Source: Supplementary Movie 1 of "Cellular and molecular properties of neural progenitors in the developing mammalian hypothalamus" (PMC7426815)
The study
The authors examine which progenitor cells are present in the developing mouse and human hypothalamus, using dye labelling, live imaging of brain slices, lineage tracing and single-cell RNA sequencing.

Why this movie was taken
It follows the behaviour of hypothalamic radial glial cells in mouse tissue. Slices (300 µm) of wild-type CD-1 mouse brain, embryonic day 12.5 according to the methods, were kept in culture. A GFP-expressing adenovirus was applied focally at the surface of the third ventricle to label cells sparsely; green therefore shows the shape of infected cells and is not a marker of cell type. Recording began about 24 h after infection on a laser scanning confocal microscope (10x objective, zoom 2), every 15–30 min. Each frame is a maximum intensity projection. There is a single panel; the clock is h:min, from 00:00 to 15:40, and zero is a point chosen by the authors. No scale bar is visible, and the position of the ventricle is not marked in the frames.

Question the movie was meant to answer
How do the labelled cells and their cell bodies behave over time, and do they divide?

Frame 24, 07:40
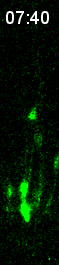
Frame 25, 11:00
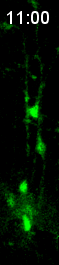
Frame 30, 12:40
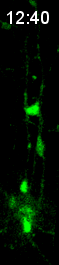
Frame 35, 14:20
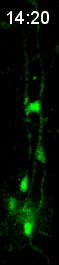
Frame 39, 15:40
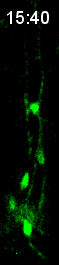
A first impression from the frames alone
The apical daughter beyond the presumed ventricular surface appears to carry a changing, curved far-side process. Seen: from about 12:00 a thin fibre lies beyond the apical daughter. At first it is faint and fairly straight, running toward the edge of the field. From about 14:00 it is brighter, more continuous with the daughter's far pole and clearly curved, and by 14:40–15:40 it seems to end inside the field. A fainter sideways fibre near the same soma is visible around 11:40–13:40 and then becomes hard to see. Inference: the daughter may have left the mother's wall and be extending processes in the ventricular lumen or into the opposite wall, or it may be a young neuron with an axon-like process. Normally an apical daughter keeps an apical foot at the surface and regrows processes basally, so an outgrowth on the far side would be unusual. A closed or tightly apposed third ventricle could allow a daughter to insert across it. An overlapping fibre from an unrelated cell remains possible.

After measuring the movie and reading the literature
Apical daughter has an unexplained far-side fibre
After one mouse hypothalamic stem cell divides at the ventricle, the daughter nearer the ventricle settles slightly beyond the line where its neighbours end and seems to carry a thin fibre pointing away from its parent wall; the paper's own fixed image shows this fibre without comment, and where it leads is untested.

What this cannot show comes first. There is no depth information, no stain for either ventricular wall, and the end of the fibre is outside the field. So whether a daughter cell has crossed the ventricle is untested. The evidence is one cell, 1 of 1 in this movie; the single comparable division in the five other movies opened does not repeat it.

In embryonic mouse hypothalamus a radial glial cell rounds up where its neighbours' endfeet stop and divides, one daughter towards the pia and one towards the ventricle. From about 12:20 a fibre is clear beyond the ventricle-side daughter. It is undetected before division, although an artificial fibre of similar brightness would have been found, and it rises gradually from 11:40 during continuous recording. It brightens about 2.4-fold while a neighbouring fibre stays constant. By the last frames it joins the soma without a gap; earlier it does not clearly do so. The paper's sharper fixed image of the same cell shows it meeting the tapering soma and running about 28 um out of the picture.

Parts of the first description are wrong. The fibre does not end inside the field: registration leaves a blank strip, and all six traceable tips lie on its edge. The bending is a few micrometres. The sideways fibre persists. The soma's jump across the missing interval is shared by a neighbour; relative to it, the far pole had passed the endfoot line by about 10 um at 07:40 and then stayed.

Where does the fibre go? Nuclei lie around and beyond the daughter in the fixed panel, so I favour, at about 40%, a real process entering tissue across a closed or filled ventricle. Against this, a sparser nuclear band at the daughter's level could be the ventricle, and other sections in the paper show a dark, apparently open third ventricle. An oblique surface, an overlapping fibre, or a culture effect remain serious rivals, about 20% each.

The paper prints the fibre in Fig. 2a but describes only one hRG and one hmRG daughter, both SOX2+. The nearest opened result is the zebrafish crossing division, which happens before a lumen exists. What is left as new is narrow: one mouse daughter with an unremarked far-side fibre. The original z-stack with ZO-1 staining of both walls would decide it.

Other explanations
1. True surface oblique or deeper than the endfoot line (about 20%): an ordinary apical or surface-hugging process of a cell in its own wall. For: early surface haze slopes down to the right like the fibre; maximum projection of a thick slice; nuclei continue beyond the daughter. Against: labelled endfeet end at about y=212 and the authors' dashed 3V line maps to about y=216, but the fibre reaches about y=257, roughly 20-28 um beyond after allowing for tissue shift.

2. Overlapping fibre of another cell (about 20%): For: a second fibre without a soma in the field runs to the same edge; the fibre already spans the field when first traceable; early profile has a dip. Against: junction at the tapering pole in the fixed panel; gapless profile in 35-39; brightening.

3. Culture effect (about 20%): growth into a collapsed lumen or over a cut surface in a virus-injected slice, or drift into focus. For: long culture, hazy bright material at the 3V, dark 3V in other sections. Against: nuclei accompany the fibre; neighbour brightness is stable.

4. Young neuron with an axon (small, compatible with 1 and 3): against: text says SOX2+; no evident NeuN. NeuN is late and TUJ1 was not tested on this cell.

5. Noise, gain, splice: rejected for the fibre; accepted for the apparent tip and the apparent soma jump.

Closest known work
- PMC2791883 (opened), nearest: zebrafish midline "C-division". Same: the midline-side daughter crosses and its far side stretches to the opposite basal surface, while its sister stays. Differs: solid neural rod before a lumen, nearly all cells, fish. Left as new here: one imaged mouse hypothalamic daughter with a far-side fibre at a formed ventricle; crossing itself is not shown.
- PMC5290330 (opened): human neuroepithelial cells in adenovirus-GFP slices regrow basal processes in both daughters. Same method, opposite direction.
- PMC7108746 (opened at key passages): spinal cord dorsal collapse; walls remodel and cells delaminate; no crossing in the passages read.
- PMC3623869 (not opened, abstract): interdigitation across the zebrafish midline.
- PMC8995095 (not opened, abstract): lateral sub-apical protrusions of chick and human neuroepithelial endfeet.
- PMC7426815: the source, pictures it without comment.

Limited searches for a mammalian or third-ventricle case found no match.

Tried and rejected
- Gain change as cause of the fibre: rejected, neighbour unchanged between 29 and 39.
- Fibre already present before division: not found at the path or 10 px higher; spiked-in fibres of brightness 10-30 would have scored 7-23. A fainter or out-of-focus fibre is not excluded. After frame 25 the 10-px-higher test overlaps the soma and is not usable.
- Sudden appearance across the 07:40-11:00 gap: rejected within sensitivity; contrast rises from 1.2 (25-26) to 17.3 (29-31) in continuous recording. Slow focus drift is not excluded.
- Retraction into the field: rejected for the 6 of 6 traceable tips.
- Migration of the daughter during the gap: rejected relative to one neighbour.
- Loss of the sideways fibre: rejected.
- Pixel-level nuclear profile across the ventricle: not possible, figures could only be viewed.

